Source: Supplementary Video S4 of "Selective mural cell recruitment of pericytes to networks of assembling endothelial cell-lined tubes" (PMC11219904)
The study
The authors compare two human mural cell types, brain vascular pericytes and coronary artery smooth muscle cells (CASMCs), cultured with human endothelial cells (ECs) in 3D collagen gels, in an assay used to study how vessel networks assemble.

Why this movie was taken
It is one of a set of live recordings of each mural cell type with ECs. By the text, this one shows GFP-labelled CASMCs (green) with ECs, most likely umbilical vein ECs not pre-treated with VEGF. ECs carry no stated fluorescent label here and appear in the grey transmitted-light image. Both types were mixed into the gel (about five ECs per mural cell) in serum-free medium with FGF-2, SCF, IL-3, SDF-1α and insulin. Single panel, 10x objective, one image every 10 min, over a stated 0 to 72 h; no clock or scale bar is visible.

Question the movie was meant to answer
How do the ECs and the green mural cells each behave over time, and how are they positioned relative to each other?

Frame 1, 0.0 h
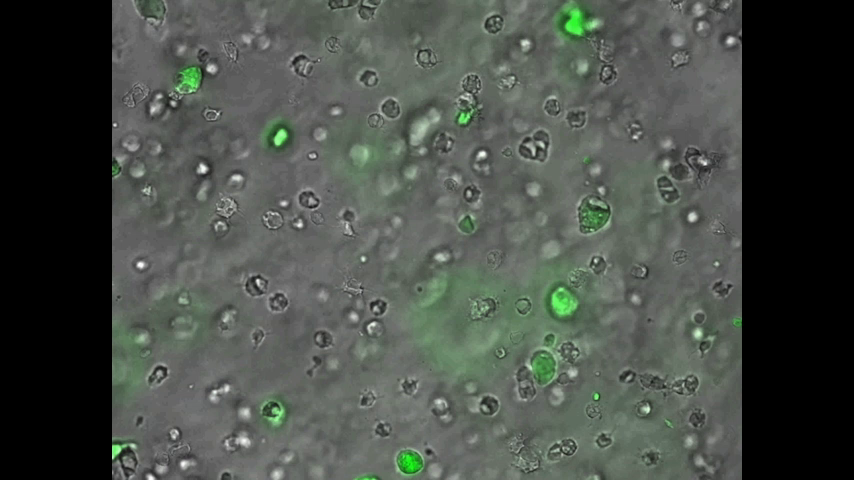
Two human cell types have been dispersed in a 3D collagen gel to assemble a vessel network from scratch. In related collagen assays, endothelial cells (ECs) grip collagen through integrins, especially α2β1, form intracellular vacuoles and lumens under Cdc42 and Rac control, and use the membrane protease MT1-MMP to carve tunnels in the matrix as they join into tubes. FGF-2, SCF, IL-3, SDF-1α and insulin sustain this without serum. In EC-pericyte cultures, EC-derived PDGF-BB, PDGF-DD, endothelin-1, HB-EGF and TGFβ1 together drive pericytes onto the tubes, where the two cell types lay down basement membrane (PMC9441561). The movie tests whether the GFP-labelled coronary smooth muscle cells (CASMCs) follow this pattern, and where they settle.

For now there is no network. Most unlabelled cells, presumably ECs, are separate and rounded, at many depths in the gel. Some already extend short, spiky protrusions, suggesting they have begun to engage collagen, and a few pairs or small clusters touch. Clear compartments inside some cells could be early vacuoles, but one image cannot establish that. The sparser CASMCs are mostly rounded and often larger, with little spreading. A few lie against unlabelled cells, which at this stage probably reflects chance mixing rather than recruitment. The broad, diffuse GFP haze comes from CASMCs outside the focal plane.

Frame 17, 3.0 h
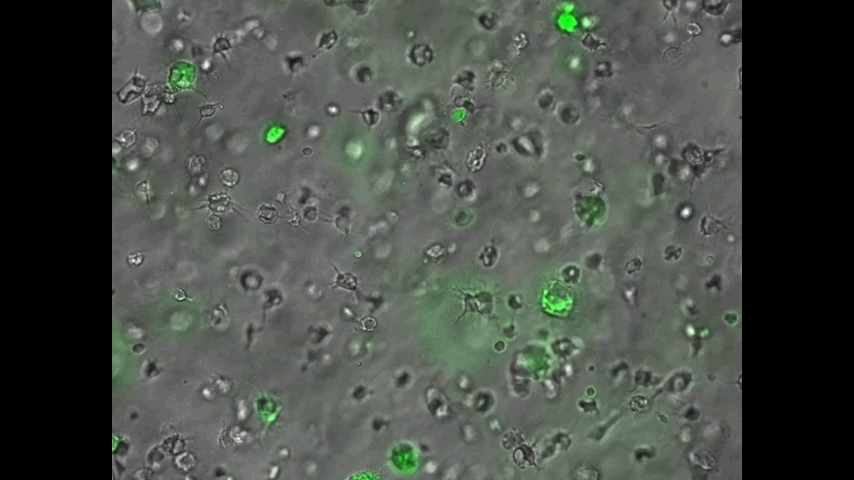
The ECs are moving from simply sitting in collagen to probing and pulling on it, while the CASMCs lag. Unlabelled cells that began with short spikes now send out long, thin, sometimes branched processes. One near the centre of the field builds a radial crown of them from about 1.5 h, and a few others stretch into spindles, most clearly at lower right. This speed fits actin-driven protrusion stabilised by integrin–collagen adhesions, probably under Cdc42 and Rac. Some processes reach toward neighbouring cells, but there are no continuous cords or convincing lumens yet.

The CASMCs stay large, compact and nearly in place. The one beside the crowned EC turns lobed by about 2.1 h, suggesting cortical activity or early attachment rather than migration, and its neighbour below becomes rougher-edged by 2.8 h. None clearly travels toward an EC, so recruitment has not visibly begun. The focal plane shifts briefly near 1.9 h and again just before 3 h, so the granular GFP and the cells that abruptly appear or darken at those moments are not evidence of remodelling, movement or death.

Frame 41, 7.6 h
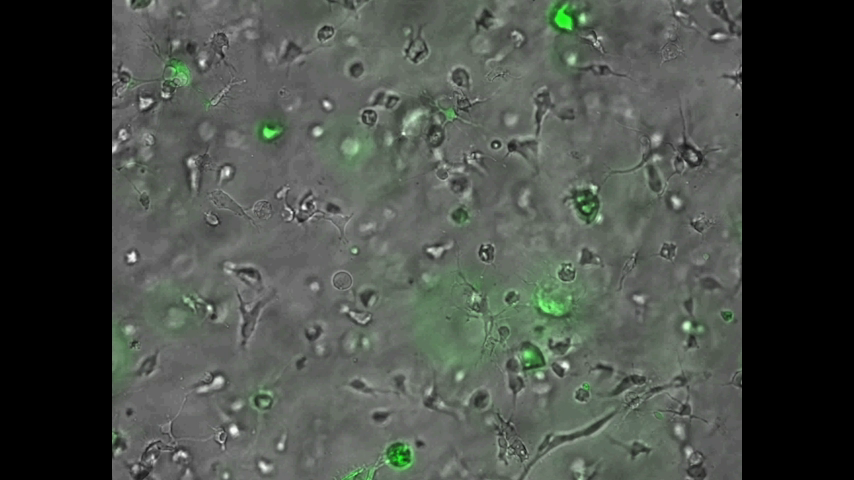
The ECs are passing from probing the gel to elongating and linking up. Many have turned from rounded to spindle-shaped or branched, and the crowned EC has sent long processes down toward its neighbours since about 4.6 h. At lower right, spindles lengthen and by 7.6 h appear to line up as a cord, though cells overlapping at different depths could mimic a join. Integrin-based traction, with MT1-MMP clearing collagen, probably drives this. No lumen is convincing yet.

The CASMCs are now engaging the matrix too, about two hours or more after the first ECs. The one beside the crowned EC already has a fringe of fine radial spikes by about 3.8 h, the upper-left one has a thin process by about 4.2 h, and the small one at upper centre becomes star-shaped by about 6 h; one at the bottom edge also extends thin processes. Others stay compact. Their cell bodies barely move, so they are reaching out from where they were seeded; contacts with ECs still do not demonstrate recruitment.

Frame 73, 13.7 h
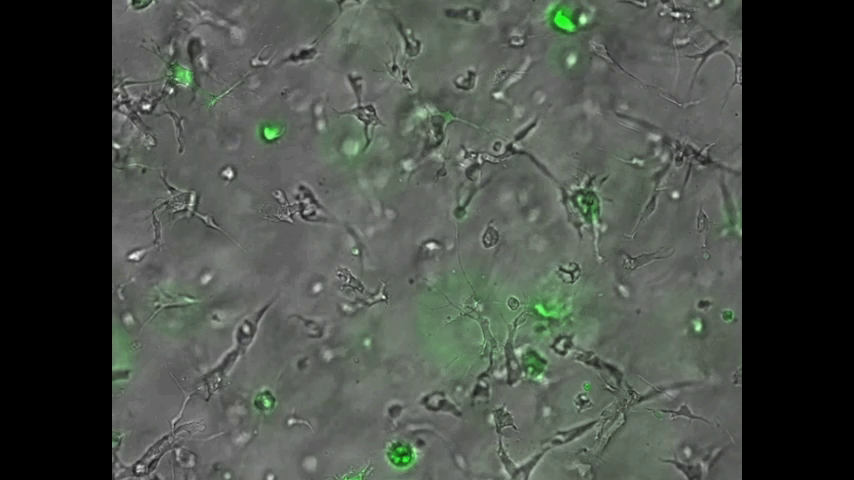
The ECs are now assembling multicellular cords, and they make most of the moves toward the CASMCs. Cells at lower left align into a chain, and the lower-right cord gains a branch. A clear oval in one chain cell could be a vacuole or a nucleus, so lumen formation remains unproven.

Right of centre, an EC drives a thick process into a spiky CASMC by 9.7 h and stays linked through 13.7 h. A second GFP-negative link, from the opposite side, breaks at its far end by about 10.6 h and shrinks back onto the CASMC, leaving only a stump there by 12.7 h. Here the hold on the CASMC outlasts the hold on the neighbouring EC, probably because that adhesion bears more traction. The crowned EC's thin upward process also reaches a small GFP-positive cell.

CASMCs respond by extending rather than travelling: the star-shaped one sends a long process toward the same EC junction, while several others stay rounded. The CASMC beside the crowned EC changes from round to a jagged crescent by 10.6 h, perhaps through contraction or a shape change in depth. This looks like contact by mutual reaching, without clear CASMC recruitment.

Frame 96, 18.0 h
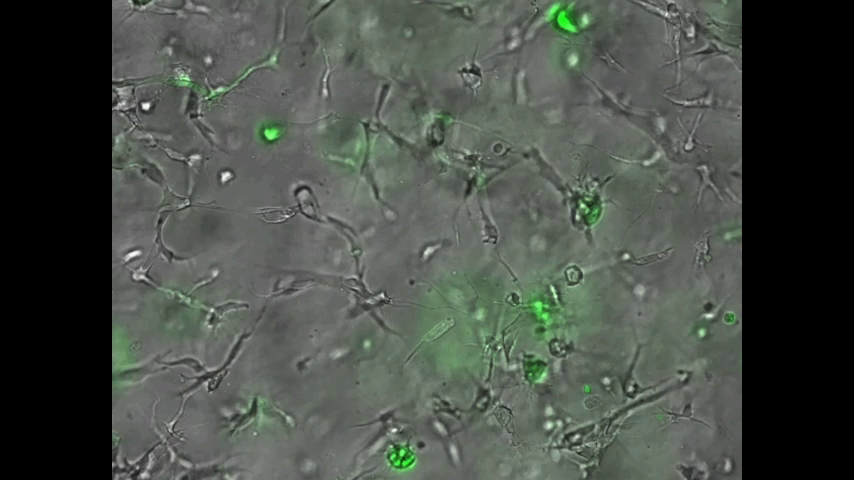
The EC cords are being joined, broken and rewired, and the first CASMC is carried into them. The small GFP-positive cell reached earlier by the crowned EC sits at the foot of two strands from the central EC cluster; from 13.7 to about 17 h it is drawn up into that cluster, some two EC widths, while the crowned EC's link to it breaks. Pulling by ECs explains this as well as active migration. A rounded EC below extends upward by 14.4 h, joins the same place by about 16 h, then sends a thin process down toward the CASMCs by 18 h. Left of centre, separate ECs become a continuous branched cord, while the lower-left chain loses its straight alignment. The lower-right cord becomes a straighter band with parallel edges, a candidate tube without a proven lumen.

Other CASMCs mostly engage in place. The lower-left one, compact until about 15 h, becomes branched by 18 h. The upper-left one draws out into a long strand while its body dims, as expected if its cytoplasmic GFP spreads along it; whether it lies on an EC is unclear. Others remain round, so engagement is markedly uneven.

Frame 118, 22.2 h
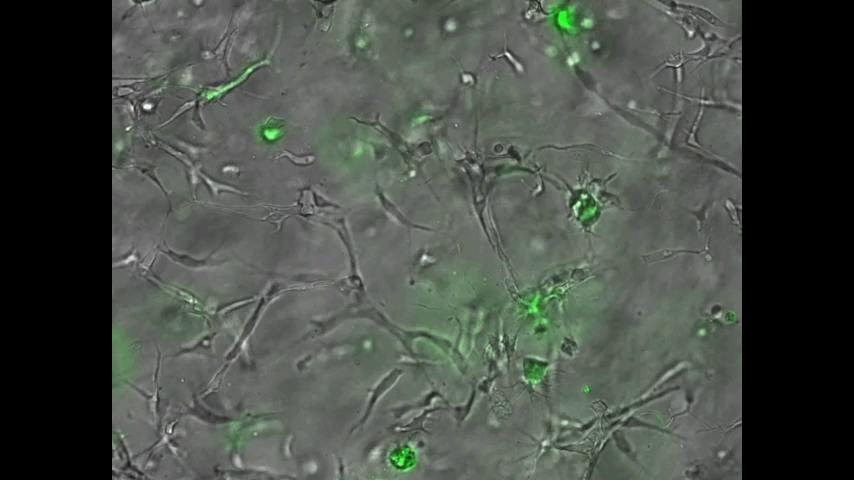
The ECs are consolidating some links into longer cords while dissolving others, and their outgrowth again closes most of the distance to the CASMCs. The central EC's thin downward process reaches the spread CASMC below by about 19.4 h. By 21-22 h it is a thicker, parallel-edged strand joining that CASMC to the upper cluster, probably as EC bodies or cytoplasm follow the first protrusion. It could be an early tube or two cells side by side.

Next to this CASMC, a rounded cell swells into clear compartments by about 20 h, then flattens along it by 22 h. Vacuole formation is possible, but blebbing is not excluded.

Left of centre, the branched cord extends toward this region, while an arched EC connection breaks near 21 h, leaving a lone spindle. The thick EC link to the spiky CASMC thins. The lower-right band splits into diverging strands, weakening its case as a single tube. The round CASMCs still barely move.

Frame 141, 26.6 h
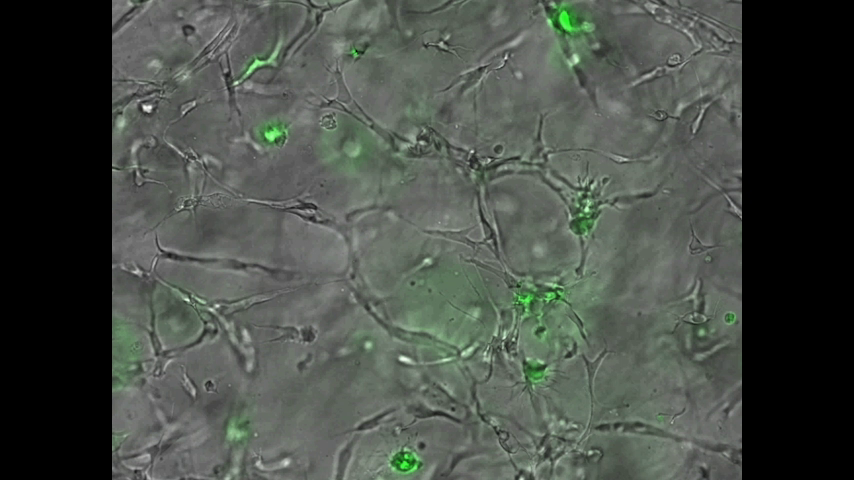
The EC network is shifting from linear cords to closed loops, with CASMCs built in as nodes where they already sit. The spiky CASMC gains a process toward the spread CASMC below by about 23 h. That link persists, and the earlier thinned EC link thickens again, completing a ring with the central strand. GFP does not show whether ECs or the CASMC form the new side.

The lone spindle reaches up to the central EC cluster by 23.7 h, then loses that link by 25.8 h. Meanwhile a branch from the left cord meets it, leaving a bridge toward the central strand. The left cord also smooths into a continuous curve, probably as traction tightens junction-linked cells; parallel edges alone do not show a lumen.

The upper-left CASMC offers the clearest translocation so far: its rear retracts and its body shifts toward the upper EC branches, mostly after 25 h. This could be recruitment, but elastic recoil or pulling by ECs would look similar. Most other CASMCs stay put, and the lower-right EC band keeps reorganising.

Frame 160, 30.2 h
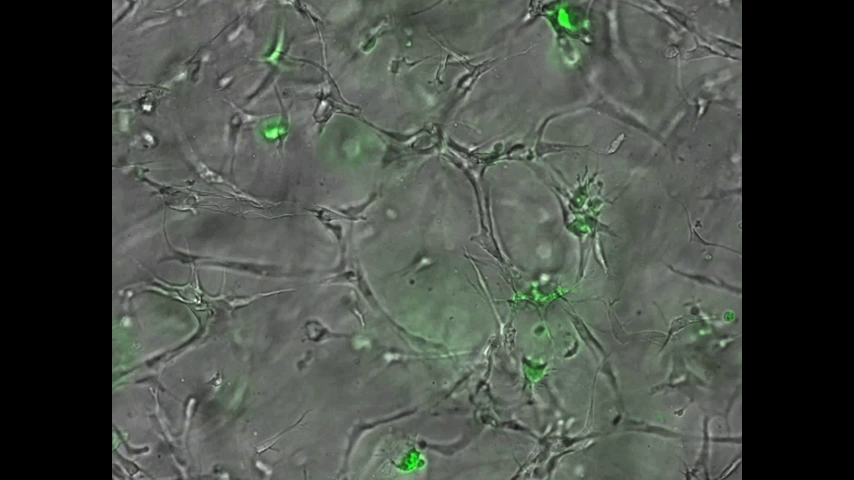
The ECs are spending some established links to build new ones, so the ring completed earlier is reopening on its CASMC side. At the ring's upper right, a short EC sprout thickens by 27.2 h, branches at its tip by 27.7 h, then commits to one direction and arches toward a distant strand by 30.2 h; defocus there leaves the join unproven. As it lengthens, the neighbouring EC link to the spiky CASMC thins, probably because cell bodies or cytoplasm flow into the sprout and adhesions on the old side weaken.

The spiky CASMC stays put, loses its rightward link early, and gains a second downward process. The central strand persists, but its bridge toward the left cord stretches out and is lost by 30.2 h. The left cord also thins. A new strand runs from the spread CASMC toward the lower-right band.

Two other mural cells travel. The upper-left CASMC keeps shortening and shifting toward the EC branches. The lower-left CASMC, out of focus, begins to move up toward a left-hand EC node, by more than one EC width, in line with a blurred strand hanging from that node. Both could be migrating or being pulled.

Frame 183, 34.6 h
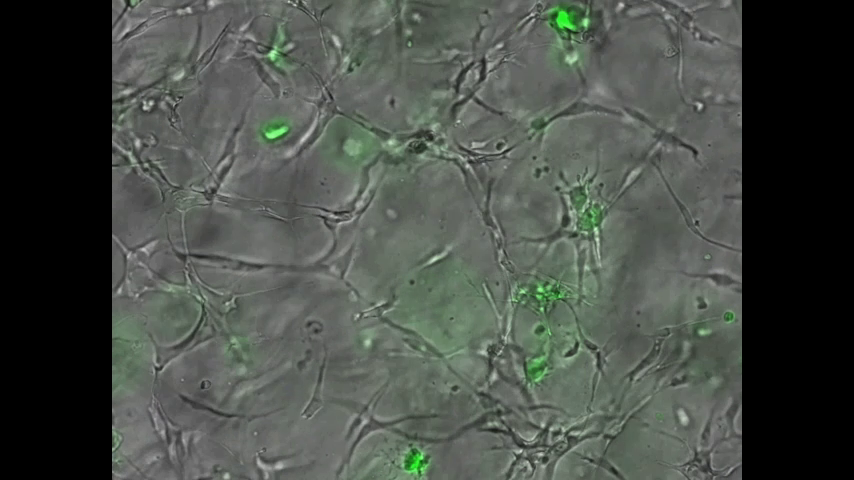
The ECs are closing new loops while letting an older one go, and two mural cells are in transit. The left cord, which had been thinning, sends a process toward the upper cord; it thickens and forms an apparently continuous link by about 33-34.6 h, replacing the lost bridge by another route. The arching sprout is now a thick strand meeting its distant neighbour, which supports a real join. The old EC link to the spiky CASMC survives to about 33.8 h and then is gone, leaving small dark fragments. A process now angles out from that CASMC's lower side, perhaps the recoiled remnant. The central strand persists but becomes narrow and beaded, weakening the case for a tube.

The lower-left CASMC makes the largest shift, about three EC widths further toward the left-hand EC node, still slightly out of focus. A small, weakly GFP-positive body, probably the CASMC drawn into the central cluster earlier, moves along the upper EC cord to a branch point by 33.8 h; both suggest cords or earlier strands serving as tracks.

The uppermost-left CASMC changes from a strand to a dimmer, branched shape among ECs. Its rounder neighbour loses its link upward and becomes a smooth oval. The spiky, brightest and lowest CASMCs stay put.

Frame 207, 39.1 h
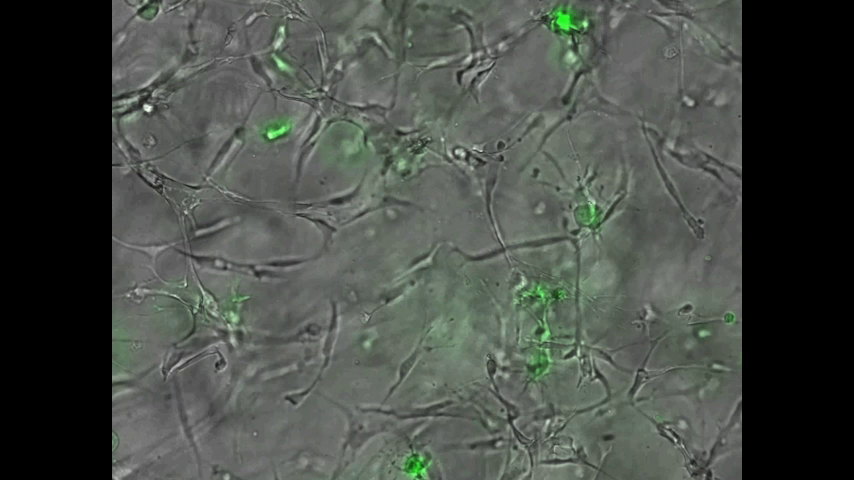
The EC network is losing connections faster than it secures them, yet one CASMC completes a long journey onto it. The lower-left CASMC reaches the left-hand EC node by about 36-37 h, comes back into focus, and forms a GFP-positive strand along the node by 39 h. Since about 27 h it has covered roughly six EC widths, the best case yet for recruitment, although traction from ECs could have helped.

Elsewhere, the left cord's join to the diagonal chain parts by about 35.3 h, and that chain is reduced to a separate spindle. The newer link to the upper cord lasts until about 38.4 h, then opens. The arching strand also breaks up late, leaving a detached spindle on its right, and the lower-right EC band thins into sparser strands. Unbalanced traction and adhesion turnover probably drive this.

Rebuilding continues around the spiky CASMC. From its underside a GFP-negative strand, probably EC, crosses the central strand by about 37.6 h and nearly meets the spindle by 39.1 h. The spiky CASMC becomes rounder but keeps its fringe. The spread CASMC forms a continuous GFP-positive bridge to the one below by about 36 h, suggesting mural–mural contact. The uppermost-left CASMC elongates again among ECs, so its branched form was temporary.

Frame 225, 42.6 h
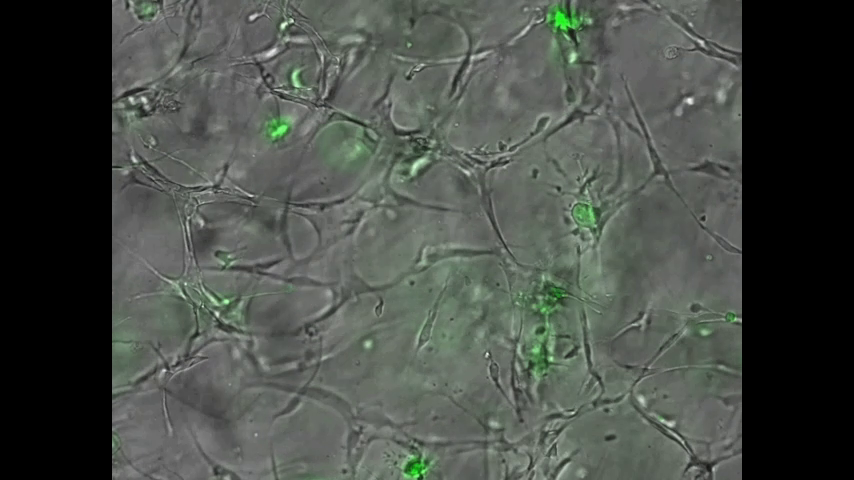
The ECs swing back from net loss to rebuilding. The left cord regains its join to the upper cord by about 40 h, by a curved strand that thickens into a broad bridge. A continuous arch now also runs from the central cluster toward the brightest CASMC. The detached right-hand spindle becomes a branched node by about 41 h and links back toward the spiky CASMC. Such fast repair suggests that released ECs keep their polarity and traction, perhaps re-using matrix tunnels left by earlier cords.

The EC strand under the spiky CASMC lets go of it after about 41 h, shifts away and meets the left-hand strands by 42.6 h. That contact was therefore not a stable anchor.

Mural cells are active at two places. At left, a small GFP-positive cell comes into focus below the upper EC node from about 40.7 h and moves down toward the node that holds the lower-left CASMC. A weakly GFP-positive cell beside the central cluster elongates along the EC bridge, and the uppermost-left CASMC becomes a crescent among ECs; both could be early mural alignment, though depth overlap remains possible. Most other CASMC bodies stay put, while a lower-right EC branch reaches toward the small CASMC at the edge. No lumen is convincing.

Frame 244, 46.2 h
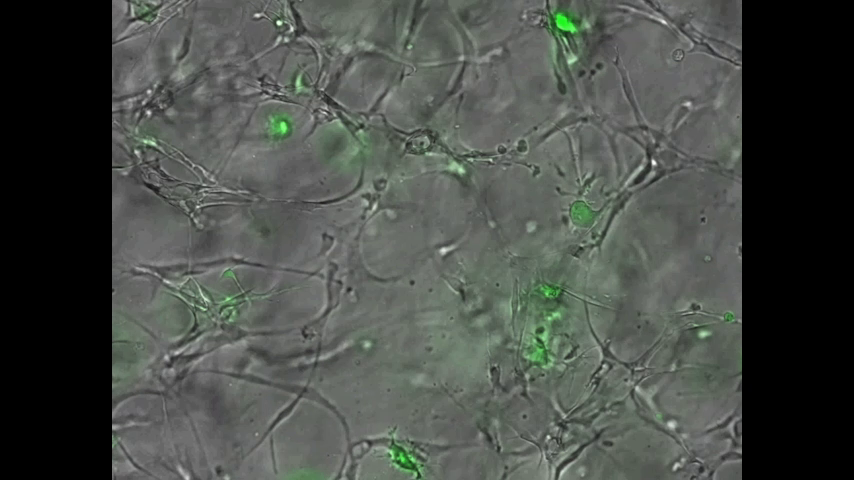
The ECs return to net loss, dismantling the centre of the network, including one of its longest-lived links. The left-hand bridge lets go of the central strand by about 43.9 h and shrinks back. The central strand then breaks and thins from about 44.8 h, leaving only faint remnants by 46.2 h. The arch toward the brightest CASMC opens at about 43.9-44.5 h, then touches its beaded free end again around 45 h. Losing one anchor probably unbalances traction on the others, though retraction and some EC death cannot be separated here. The nearby lone spindle rounds up by 44.5 h but extends again by 46.2 h, so rounding alone is not death.

To the right, the EC node survives and thickens into a band running beside the spiky CASMC, whose upper fringe gains a link to the overhead strand by about 45.6 h. Its body becomes smooth and stays put. The lowest CASMC elongates with a slight shift.

Mural cells travel while the cords fail. The weakly GFP-positive cell stretches along the cord until about 45 h, then draws in its rear and shifts about two EC widths forward. At left, the small GFP-positive cell settles beside the lower EC node by about 44-45 h, with thin processes.

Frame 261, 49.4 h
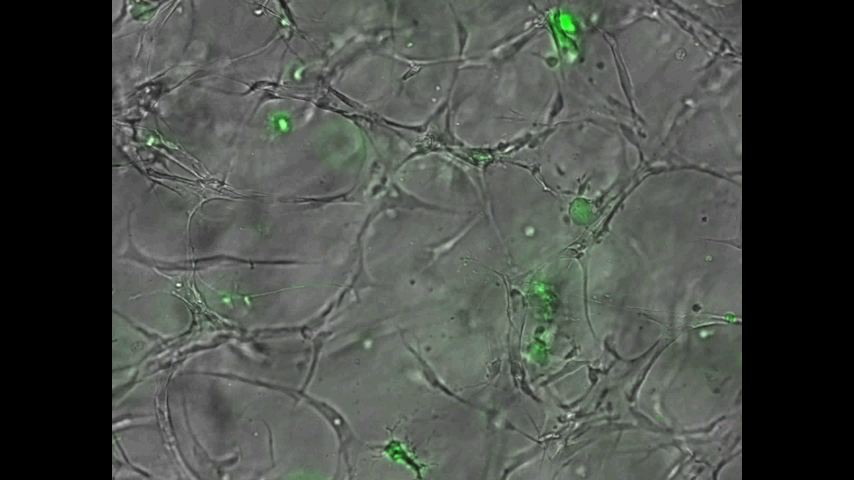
The ECs swing back to rebuilding, re-growing from the free ends left by the last collapse. The broken end of the central cluster sends a thin process toward the spiky CASMC by 46.7 h and reaches it by about 48 h. A second branch extends toward the brightest CASMC and meets the overhead strands by 49.4 h. This end therefore held living ECs, even if some of its rounded bodies were dying. The central strand's remnants also refill into a continuous, parallel-edged link by about 48 h, perhaps along an old matrix tunnel, though no lumen is proven.

A separate spindle, probably an EC, contracts, extends a tail toward the spread CASMC and is drawn against its flank by 48.8 h, again showing ECs moving toward a stationary mural cell. The weakly GFP-positive cell advances again, onto the rebuilt bridge, and becomes compact there by 49.4 h.

At left, one arched link is lost while a lower cord thickens. The lower-left CASMC pulls slightly away from its EC node by about 48 h and sends one long thin process toward the neighbouring cord; the small GFP-positive cell closes on it, so the two GFP patches at 49.4 h are probably two cells rather than one shrinking or dying.

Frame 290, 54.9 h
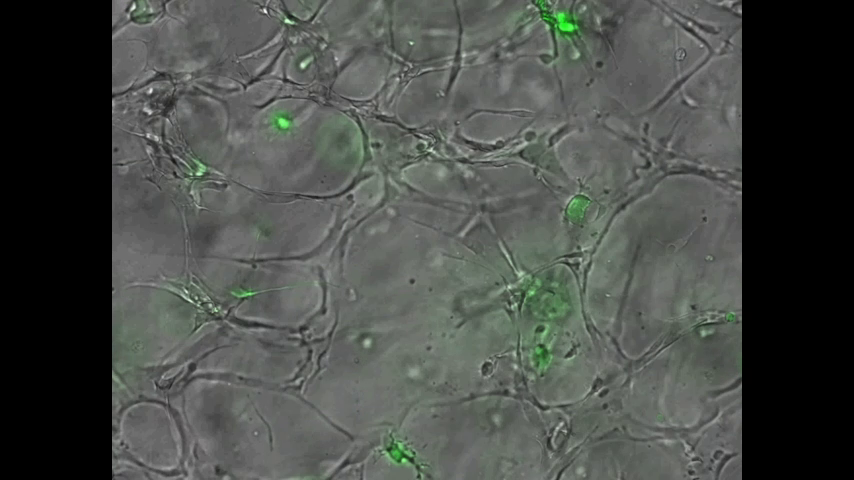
The clearest change is that mural cells again travel along the ECs. The GFP-positive cell in the left EC bundle slides to the bundle's lower branch point, mostly between 52 and 54 h, and the weakly GFP-positive cell moves about three EC widths along the rebuilt bridge toward the spiky CASMC and broadens. EC cords may serve as adhesive tracks, with PDGF-BB a possible cue, but EC traction could also carry these cells. Most other CASMCs stay put.

The ECs keep trading links. The left cord curves up to close a loop around a round CASMC by about 51 h, and the strand below bends into the neighbouring cord. A long central cord reaches the lower spindle by 51.3 h, detaches by 52.1 h and retracts. The arch above the spiky CASMC opens late.

The spiky CASMC develops a clear GFP-poor compartment at one side, a vacuole, a bleb or an overlapping cell. The lower-left CASMC becomes an elongated spindle trailing its long thin process toward the neighbouring cord, while the second GFP patch beside it leaves the focal plane.

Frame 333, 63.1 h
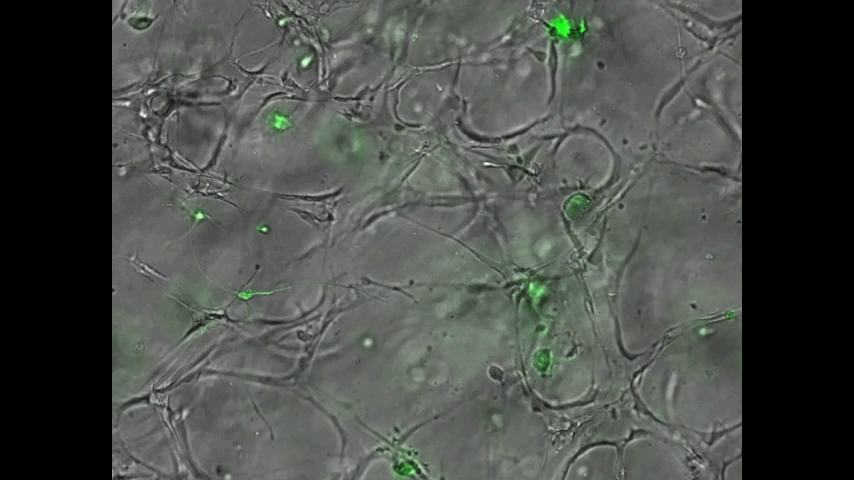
The ECs are still rewiring rather than settling, and the mural movement that looked like recruitment is partly undone. The GFP-positive cell from the left EC bundle leaves the bundle's lower branch point, mostly between 60 and 62 h, and ends as a small star with a thin process running toward the lower-left CASMC. The weakly GFP-positive cell reaches up toward the brightest CASMC at 56 h, loses that link, and draws back along its bridge. So travel along ECs, noted earlier, need not produce lasting attachment; weak anchorage or shifting EC traction are both possible.

The ECs open the left cord's loop around the round CASMC by about 59 h, leaving a retracted stump. Others close a ring beside the spiky CASMC by 60-63 h and build a new arc nearly joining the strand below the brightest CASMC. An EC strand also gathers beneath the spiky CASMC, whose GFP-poor compartment narrows to a thin outline and is gone by about 60 h: it was transient. The spread CASMC becomes more compact, probably contracting. No lumen is proven.

